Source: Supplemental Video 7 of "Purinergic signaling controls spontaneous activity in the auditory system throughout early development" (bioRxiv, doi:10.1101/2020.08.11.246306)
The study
The authors examine spontaneous activity in the mouse auditory system before hearing begins, from cochlear supporting cells and inner hair cells to spiral ganglion neurons and the midbrain, and test what signalling it depends on.

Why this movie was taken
It tests a drug on spiral ganglion neurons in an isolated basal piece of cochlea from a newborn (P0) Snap25-T2A-GCaMP6s mouse. Green is GCaMP6s, a calcium sensor expressed in these neurons (brighter when calcium rises). Left panel: baseline. Right panel: with MRS2500 (1 µM), a selective antagonist of the purinergic receptor P2RY1, added to the bath and left 5 min before recording. The panels appear to be the same piece, recorded one after the other and played side by side. Confocal, 1 frame per second, 5 min per condition, room temperature. The opening frame has a dotted outline labelled spiral ganglion neurons; the printed clock ends at 300 s. No scale bar is visible.

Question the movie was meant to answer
Does blocking P2RY1 alter the calcium activity of spiral ganglion neurons, in individual cells or across the population, and if so how?

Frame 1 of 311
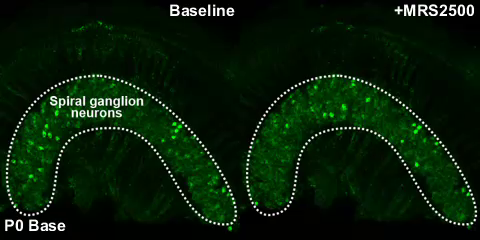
The cell bodies of the spiral ganglion neurons lie in a curved band, each sending a peripheral process outward to the inner hair cells and a central axon inward toward the brainstem. The faint radial streaks on both sides of the band are probably these fibres. From other work, before hearing begins, supporting cells beside the inner hair cells spontaneously release ATP. This activates their own P2RY1 receptors, mobilises stored calcium and opens TMEM16A chloride channels. The potassium that follows depolarises nearby hair cells, which release glutamate and make their neurons fire in bursts (PMC7015667). Because each release event reaches neighbouring hair cells, neurons from the same stretch of cochlea should light up together. MRS2500 tests whether that coordination, or the activity of single neurons, requires P2RY1.

This labelled opening image is a prepared still, sharper and higher in contrast than a 1 s frame and probably averaged over several seconds, so its bright somata cannot be assigned to one moment. At baseline, bright neurons are scattered through both limbs. Several in one limb recur at matching places in both conditions, so they may hold persistently high calcium or express more sensor. The still cannot separate them from neurons caught in a transient, or show whether any neurons were active together.

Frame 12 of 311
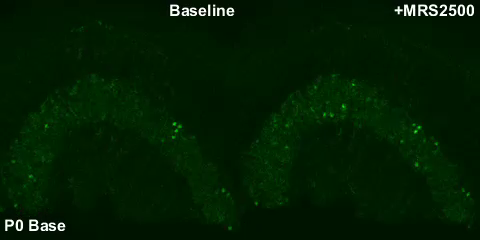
The recording itself begins with the baseline ganglion nearly silent. A bright trio in one limb, a small pair near that limb's tip and a few isolated somata in the opposite limb stand out at 1 s, and no neighbouring group is raised. The cluster of neurons near the inner edge of the opposite limb that looked bright in the opening still is represented here by a single cell. That still has a different contrast and probably combines other moments, so the difference is no evidence that calcium fell or that a shared event has just ended.

The trio is bright here as well as in the still, and matching cells are bright with MRS2500, which fits high resting calcium or sensor level better than firing.

With MRS2500, several neurons at the bend and in the same limb as the trio are already bright. One second cannot show whether they are steady or active, and no drug effect can be judged yet.

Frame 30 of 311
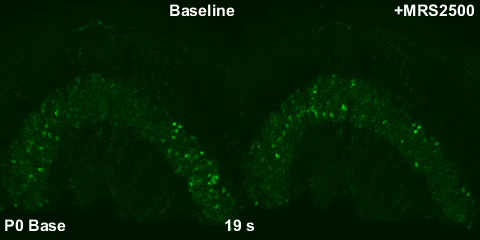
The baseline ganglion now shows two group events of different kinds. From about 10 s, scattered somata in the limb opposite the bright trio raise GCaMP6s signal one after another, and many stay raised to 19 s. Then, at about 17 s, a denser group fills the width of the outer half of the trio's limb, its neurons rising within roughly a second of each other, while the bend stays quiet. This confined recruitment fits burst firing driven by one stretch of inner hair cells, probably after a local supporting cell release, though neither cell type is resolved here. The trio holds steady throughout, supporting the view that it is not following these events.

With MRS2500, neurons also become active: from 13 to 19 s, somata and a thin, process-like streak brighten along the inner edge of the bend and into the adjoining limb. P2RY1 block therefore has not silenced the ganglion. This recruitment is sparser than the dense baseline patch, covering about half the area active at baseline near 20 s, but it is no more staggered than the baseline event in the opposite limb. A single episode cannot show whether coordination is weakened. Remaining activity could come from hair cells firing without P2RY1 drive, or from incomplete block.

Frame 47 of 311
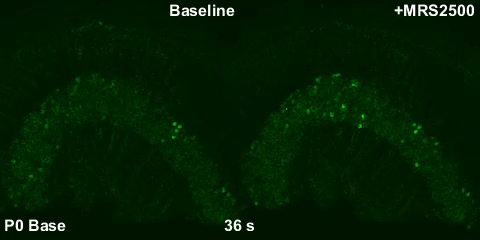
The baseline neurons are now shutting down as a group. The dense cluster in the outer half of the trio's limb still holds high GCaMP6s signal at 22 s, has largely faded by 25 s, and is near resting level by 28 to 30 s. Such a shared decline suggests that a common drive ended, probably as local hair cells repolarised and glutamate release stopped. Calcium clearance and the slow off-rate of GCaMP6s, at room temperature, make the fade outlast the firing. The opposite limb falls more gradually, with a few somata still raised at 36 s. The trio and a small pair near the limb's tip stay bright through all of this, and both have counterparts with MRS2500.

With MRS2500, the recruitment into the adjoining limb also fades by about 28 s, but several bend neurons stay raised. By 36 s two close neighbours at the inner edge of the bend have brightened, without the full-width recruitment seen at baseline. This hints at smaller groups under P2RY1 block, though the sample is still short.

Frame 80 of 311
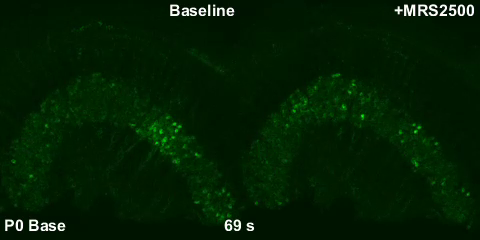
After more than 30 s of near silence in this limb, the baseline neurons fire together again. From about 66 to 69 s a dense patch beside the steady trio raises GCaMP6s signal across the full width of the ganglion, and a second group rises at the limb's tip within about a second of it. Radial fibres running inward from the patch brighten too, probably central axons carrying the burst. A short band also lights up peripherally, roughly opposite the patch, near where inner hair cells should lie. It could be afferent endings or hair cells, and it strengthens the case for drive from one cochlear stretch. Whether the tip group shares that trigger is unclear.

With MRS2500, neurons are active but spread out in time: by 58 s many somata brighten on the opposite-limb side of the bend and some remain raised at 69 s, while a few near the trio's counterparts rise together at about 60 s. The bend group is sizeable, so my hint of smaller groups was too simple; looser, more prolonged recruitment under P2RY1 block fits better so far.

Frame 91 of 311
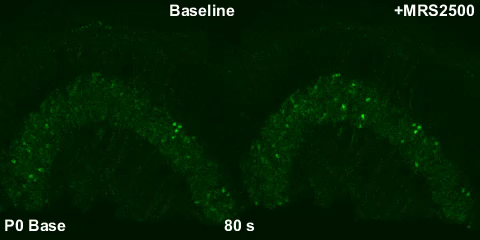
The baseline burst ends in the neurons' thin processes before it ends in their cell bodies. The patch peaks near 71 to 72 s, its recruitment having crept toward the bend, where the last neurons join two to three seconds after the main patch. The peripheral band and the central fibres then fade together and are mostly gone by about 76 s, while somata in the patch are still visibly raised and keep roughly a fifth of their peak rise at 80 s. Because both sets of processes fade at about the same time, the order does not show which end of the neuron switched off first; thin processes probably just clear calcium faster. The tip group stays bright until about 78 s. That longer course leans toward a separate trigger, although it began almost together with the patch. The trio again outlasts everything.

With MRS2500, the group on the opposite-limb side of the bend dims gradually, while several bend neurons remain raised. One neighbour brightens alone around 76 s and persists. Single neurons therefore still raise calcium under P2RY1 block, but no dense patch or matching peripheral band accompanies them here.

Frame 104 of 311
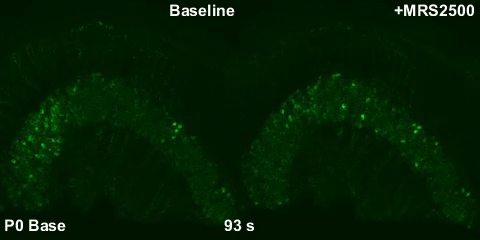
The baseline neurons of the limb opposite the trio are firing as a group again, while the bend and the trio's limb stay quiet. After low activity to 86 s, somata in the middle of this limb raise GCaMP6s signal at 89 to 90 s. Neighbours on both sides, including those toward the bend, join by 91 s, and by 93 s a dense patch fills the ganglion's width with a sharp edge at the bend. Faint radial streaks peripheral to this limb also brighten, probably the neurons' peripheral processes. Recruitment that widens within about two seconds could reflect ATP or potassium spreading among supporting cells and reaching more hair cells, though neither is resolved and one frame per second barely captures the order. This limb and the trio's limb have now burst at different times, as expected from separate local triggers.

With MRS2500, a few somata where this limb meets the bend brighten from about 84 s, a pair stands out at 89 s, and others across the bend follow by 93 s. P2RY1 block thus still permits multicell activity, but recruitment remains slower, patchier and less sharply bounded than at baseline.

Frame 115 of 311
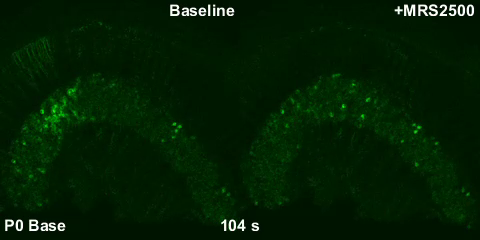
The baseline ganglion ends one burst and starts another within seconds. The patch in the limb opposite the trio dims from 95 s and has fallen to about a quarter of its peak by 99 to 100 s. At 101 s a compact group nearer the bend raises GCaMP6s signal almost simultaneously, brightening further to 104 s. It overlaps the earlier patch and crosses its sharp edge, so that edge probably marked the reach of one drive, not a fixed anatomical boundary.

A comb of parallel radial fibres peripheral to this group brightens at 101 s too, with a clear lateral limit. These are most likely peripheral processes running toward the inner hair cells, strong support for shared input from one short cochlear stretch. Fibres and somata first appear raised in the same second, so which led is unresolved.

With MRS2500, bend neurons mostly persist, and only one or two somata there brighten between 98 and 104 s. No compact patch or fibre comb forms, consistent with individual activity outlasting coordinated drive under P2RY1 block.

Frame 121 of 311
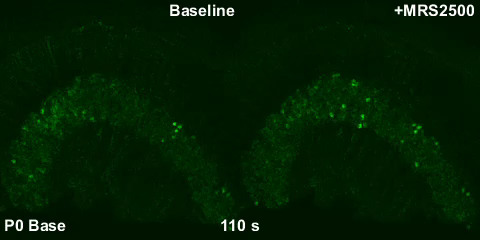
The compact group of baseline neurons is winding down together, about 9 s after it first brightened. The peripheral fibre comb loses GCaMP6s signal steadily from 105 s and is reduced to one or two fibres at its bend-side edge by 110 s, while the patch of somata fades more slowly and is still faintly visible. No new group joins. The shared decline fits a common hair cell drive that has stopped. The slower somatic fade probably reflects slower calcium clearance in cell bodies, as in the earlier burst. A few somata, including one at the outer edge of the patch, stay raised, so not every neuron here follows the group.

With MRS2500, neurons become active almost singly: two adjacent somata at the inner edge of the bend brighten around 106 s, and another at its outer edge peaks about 108 s. The inner two stay bright at 110 s while the outer one is already dimming, with no patch or fibre comb. These isolated rises suggest activity driven nearly cell by cell, perhaps by individual hair cells or by the neurons themselves.

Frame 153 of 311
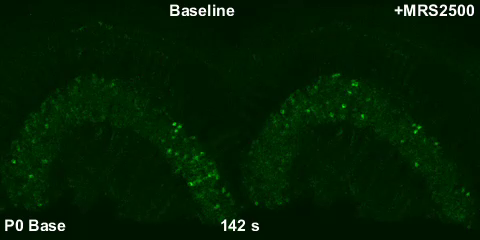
The baseline neurons in the trio's limb fire as a group again after a long lull. Before that, only small sets were active: a few somata far along the opposite limb brightened by 115 to 121 s and faded by about 131 s, then a few toward the trio limb's tip rose briefly around 126 s. At 137 s the limb is near rest, but from 141 to 142 s many somata across its width brighten between the trio and the tip. A row of somata with a thin line, probably a radial fibre bundle, crosses the group. Faint peripheral streaks beside it brighten in the same two seconds, probably peripheral processes, which points to hair cell input although no hair cells are resolved. This limb burst earlier too, so the same stretch is probably driven repeatedly by successive local releases.

With MRS2500, scattered bend neurons stay active, but no dense patch forms. The adjacent inner-edge pair stays raised for more than 20 s and then fades together by about 135 s. A soma just outward of it dims by about 125 s and has risen again by 140 s. Neighbours thus keep different schedules, as expected if P2RY1 block removes a wide shared drive.

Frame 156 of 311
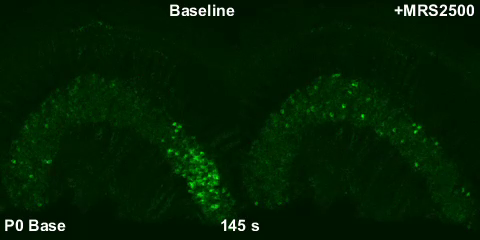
The baseline burst in the trio's limb is still building, with 142 s only its onset. Over the next two to three seconds GCaMP6s signal rises in nearly every soma across the limb's width, between the original row and its neighbours and on toward the tip, reaching about three quarters of its eventual height by 145 s and still climbing. The steep, shared rise fits many neurons firing together under one strong drive and calcium accumulating over successive spikes. The bend and most of the opposite limb do not join, and the trio barely changes, so the drive stays local.

Faint radial streaks peripheral to the patch become clearer from 143 s and are near their maximum by 145 s, ahead of the somata. Others appear on the inner side of the patch. They are probably peripheral processes and central axons, which adds modest support for hair cell input.

With MRS2500, the same scattered neurons stay raised with almost no change, and the matching limb segment shows no group recruitment.

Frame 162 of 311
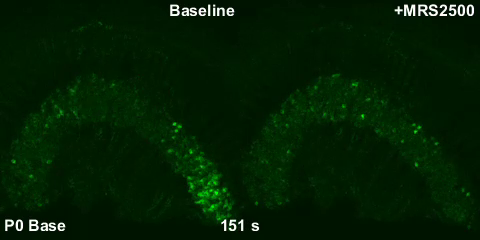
The baseline burst is moving along its limb instead of rising and falling in place. Tip-side neurons, which began to rise two to three seconds after those nearer the trio, raise GCaMP6s signal across the ganglion's width from 146 to 148 s and peak near 149 s. By 149 to 151 s, those nearer the trio are dimming, to about half their peak, while the tip-side somata stay high. Peripheral streaks opposite the patch fade over the same seconds, whereas central fibres inside the tip-side end remain visible. A drive travelling along the cochlea would do this, probably as ATP or potassium reaches successive supporting cells and hair cells; a second, overlapping local release is an alternative. The trio holds steady. Meanwhile a separate small group of somata and thin processes brightens near the bend in the opposite limb at 150 to 151 s, probably a new trigger.

With MRS2500, several bend neurons dim at different rates and one soma at the opposite limb's inner edge brightens alone from about 148 s. No travelling patch forms.

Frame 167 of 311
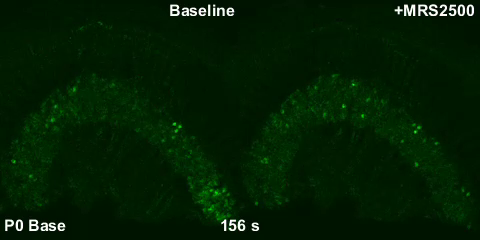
The baseline neurons are coming out of the burst in the order they entered it. Those nearer the trio are close to resting GCaMP6s signal by about 154 s, while the tip-side somata dim more slowly and together and are still clearly raised at 156 s. With recruitment over, this ordered decline supports a drive that travelled along the limb and then stopped, although two overlapping releases remain possible. The central fibres on the inner side fade sooner than the tip-side somata, as in earlier bursts, and the trio is unchanged.

In the opposite limb, the small group near the bend has not grown into a patch. Its thin processes fade and only scattered somata stand out by 156 s, so that trigger was probably weak or reached few hair cells.

With MRS2500, two touching somata in the opposite limb rise from about 152 s and stay raised, while the lone inner-edge soma has faded and bend neurons change independently. P2RY1 block still permits very local activity, possibly through one hair cell shared by that pair.

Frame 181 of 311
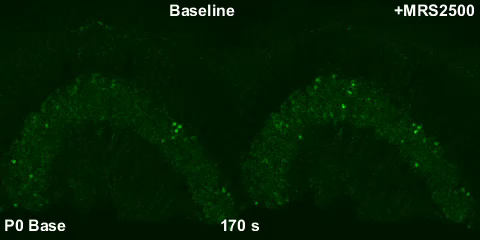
The baseline neurons have returned to a quiet interval between bursts. The tip-side patch loses GCaMP6s signal together, most steeply between 156 and 161 s, and is close to rest by about 168 s. The shared fade with no new recruitment suggests that the drive had already ended and the remaining signal was mostly calcium clearance and slow sensor decay. In the opposite limb, one soma near the bend brightens at 158 s and fades within several seconds. By 170 s little stands out beyond persistent cells such as the trio and the pair near the tip.

With MRS2500, activity continues cell by cell. A soma at the opposite limb's inner edge rises by about 163 s, one in the bend follows by 165 s, and outer-edge bend somata and a small cluster in the adjoining limb are raised by 170 s. Meanwhile, one inner bend neuron and the touching pair fade. P2RY1 block thus seems to replace the alternation of group bursts and shared silence with staggered activity, probably because neurons lack a common trigger.

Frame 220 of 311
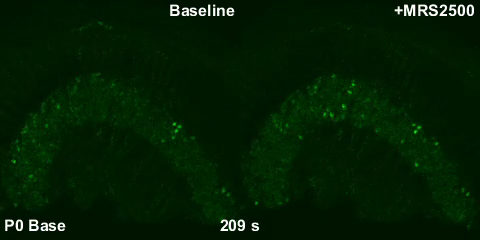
The baseline neurons stay mostly silent for about half a minute, and at the end scattered somata along the outer half of the limb opposite the trio raise GCaMP6s signal together (209 s). This is probably the start of another locally driven event, though it is not yet a dense patch. During the lull a few somata near that limb's end rise around 183 s, and one bend neuron brightens alone at 202 s and is back to rest by 209 s. Solitary activity therefore also occurs with P2RY1 available, so the drug may unmask it rather than create it.

With MRS2500, bend neurons cycle repeatedly. Two close neighbours at the inner edge rise by 183 s, dim by 190 to 196 s and rise again by 202 s, while a soma just outward of them recovers only by 209 s. Two others toward the trio's limb stand out at 196 s and fade by 202 s. My "cell by cell" description was slightly too strict: the pair stays coupled, perhaps through one shared hair cell, but no wider stretch is recruited.

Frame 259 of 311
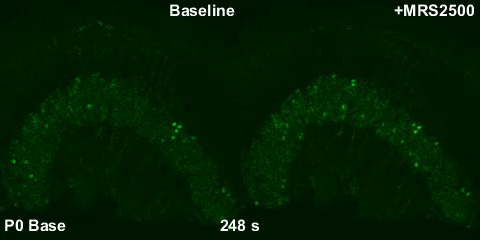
The baseline neurons let a weak event flicker out and return to near silence. Scattered somata in the limb opposite the trio dim by about 217 s, rise weakly a second time around 220 to 224 s, and fade by 228 to 235 s without forming a dense patch. The drive probably reached few hair cells, or engaged only some of their neurons. A lone bend neuron brightens at 248 s.

With MRS2500, a looser group forms. From 228 s, and most clearly at 235 s, many somata on the opposite-limb side of the bend raise GCaMP6s signal, then dim unevenly by 242 to 248 s. My view that P2RY1 block allowed no recruitment beyond close pairs was therefore too strong. Residual shared drive or incomplete block could explain this, but so could independent rises that overlap by chance. Meanwhile the inner-edge pair dims together by 228 s, then uncouples: from about 240 s one cell is at rest while the other has partly recovered. The soma just outward stays raised, and two adjacent inner-edge neurons toward the trio flare at about 226 to 235 s. Mixed timing among neighbours still fits weakened coordination.

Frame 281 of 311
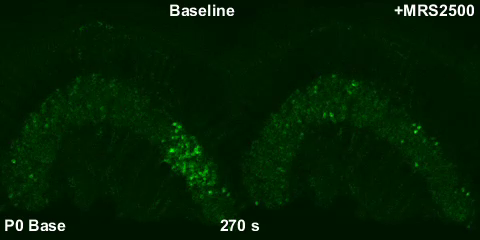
The baseline neurons produce two separate group events. First, a short comb of peripheral fibres beside the limb opposite the trio and the matching patch of somata brighten almost together at 250 to 252 s, beginning at the bend-side end of the patch. The fibres peak at about 252 s, the somata not until 255 s; fibres are nearly gone by 260 s, when somata are still about half raised, and the patch nears rest only at about 268 s. The earlier fibre peak is compatible with drive arriving from the hair cell end, but onsets differ by no more than about a second and faster calcium kinetics in thin processes would look the same.

Then the trio's limb, still near rest at 266 s, fills across its width from 268 to 270 s, stopping sharply near the trio while the bend stays quiet. This stretch has been silent since about 168 s, so strong local triggers recur irregularly.

With MRS2500, the inner-edge pair is raised together by 259 s and persists, while a nearby inner-edge soma fades and a small outer-edge cluster brightens until about 266 s. No dense patch forms, consistent with P2RY1 supporting wide recruitment more than activity itself.

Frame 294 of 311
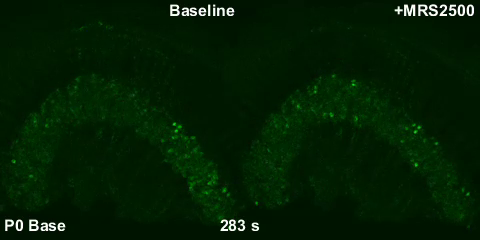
The baseline neurons in the trio's limb reach the height of their burst and then switch off in sequence. Between 270 and 274 s GCaMP6s signal intensifies across the patch, and a few more somata join toward the tip, reaching half their rise three to six seconds after those near the trio. Faint fibres on both the peripheral and central sides of the patch accompany this peak but largely fade by 279 to 281 s, while the somata remain raised. From 276 s the neurons nearer the trio dim first, and by 283 s the signal left is mostly in tip-side somata. This repeats the order of the burst at 142 to 168 s in both onset and decay, so drive probably travels the same way along this stretch, although slower clearance in tip-side neurons could contribute to the fade. The trio barely changes.

With MRS2500, the matching segment gains only isolated activity: one soma beside the trio's counterparts brightens by 279 s. At the bend, one cell of the inner-edge pair dims strongly while its partner stays bright, and another inner-edge neuron rises by 281 to 283 s. Even close neighbours are not locked together, and P2RY1 block still leaves neurons active without a shared, limb-wide burst.

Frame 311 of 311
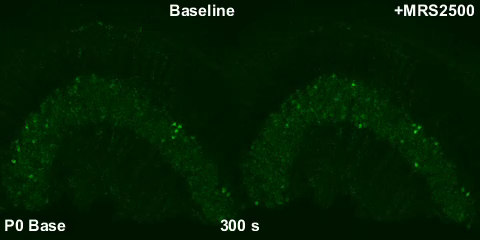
The baseline neurons of the trio's limb finish their burst together. Tip-side somata lose GCaMP6s signal steeply between 283 and 289 s and are near rest by 292 s, leaving the trio and tip pair, which have stayed bright throughout and probably reflect high resting calcium or sensor level. As this limb falls silent, scattered somata in the opposite limb rise slightly by 294 to 297 s and remain raised at 300 s. This may be another local event, but the recording ends before a patch forms.

With MRS2500, one cell of the inner-edge bend pair is near rest by about 289 s and its partner declines more slowly to the end. Nearer the trio's limb, one inner-edge neuron stays bright until about 296 s and then dims, while the soma beside it rises at 294 s and is still bright at 300 s. Neighbours thus still follow different schedules.

Over the full five minutes, P2RY1 block spares activity in individual neurons but removes the dense, limb-wide bursts, probably because supporting cells no longer excite neighbouring hair cells together. One piece, without washout shown, cannot exclude drift over time or incomplete block.

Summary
Before hearing begins, other work shows that cochlear supporting cells release ATP. Through P2RY1 this leads to potassium release, which excites neighbouring inner hair cells, whose glutamate makes spiral ganglion neurons fire (PMC7015667). Here GCaMP6s reports only the neuronal end of that chain clearly.

At baseline, neighbouring neurons rose and fell together in local bursts separated by near silence. The trio's limb burst at about 16–28, 66–80, 141–168 and 268–292 s; the opposite limb burst at about 89–100, 101–112 and 250–266 s, and more weakly at 10–36 and 208–226 s. Peripheral fibres brightened beside several bursts, supporting drive from one stretch of hair cells. The limbs usually burst at different times, as expected from separate triggers.

With MRS2500, neurons stayed active, especially at the bend, but singly, in close pairs or in loose groups (13–28, 58–75 and 228–242 s). The trio stayed bright in both conditions, probably reflecting high resting calcium or sensor level.

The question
Yes: P2RY1 block alters population activity more than the ability of single neurons to raise calcium. Dense, limb-wide bursts disappear, while individual neurons continue on staggered schedules. Dividing the ganglion into about 730 soma-sized regions, the largest number active at once fell from 161 to 55, and the mean correlation between close neighbours from about 0.66 to 0.13. About half as many regions were ever active, but those still active had transients about as often (roughly 0.5 per minute in both conditions). Frames 152–167 (141–156 s) show this best: baseline neurons burst across one limb while the matching segment under MRS2500 recruits no group. Frames 80, 104, 115 and 281–294 agree. Frames 26–34, 69–80 and 239–249 show loose groups under the drug, so coordination is reduced, perhaps not abolished.

The answer is partial: these values come from one piece and a fixed brightness threshold, and without washout or a vehicle control, drift or incomplete block remain possible.

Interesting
1. Two bursts in the trio's limb (141–168 and 268–292 s) spread toward the tip, tip-side neurons rising about 3–6 s late, and dimmed in the same order. The burst at 66–80 s instead spread toward the bend over 2–3 s. Drive may travel along the cochlea, in a direction set by where each event starts. Moderate confidence; image supporting cells and neurons together at a faster rate and measure onset times.

2. The bend rarely joined baseline bursts, yet its neurons cycled repeatedly under MRS2500: its summed active time rose about twelvefold, while the trio's limb fell to about an eighth. In other work P2RY1 block lets potassium build up around hair cells, which then depolarise and fire without coordination (PMC7015667). Unmasked intrinsic neuronal activity is an alternative, but in the study's separate movie with glutamate receptors blocked, only 24 of about 700 regions were active, so much of the activity here probably still comes from hair cells. The regional contrast is clear in this piece, the cause uncertain. Add glutamate blockers on top of MRS2500, record hair cells, and use washout and vehicle controls.

3. Two inner-edge bend neurons rose and fell together under MRS2500 for a while (183–228 and 259–268 s), but kept different schedules in the first half and separated again at about 240 and 270–285 s. Coupling is therefore intermittent: they may partly share hair cell input, or overlap by chance. Low confidence; correlate pairs over longer recordings, then trace their peripheral processes.

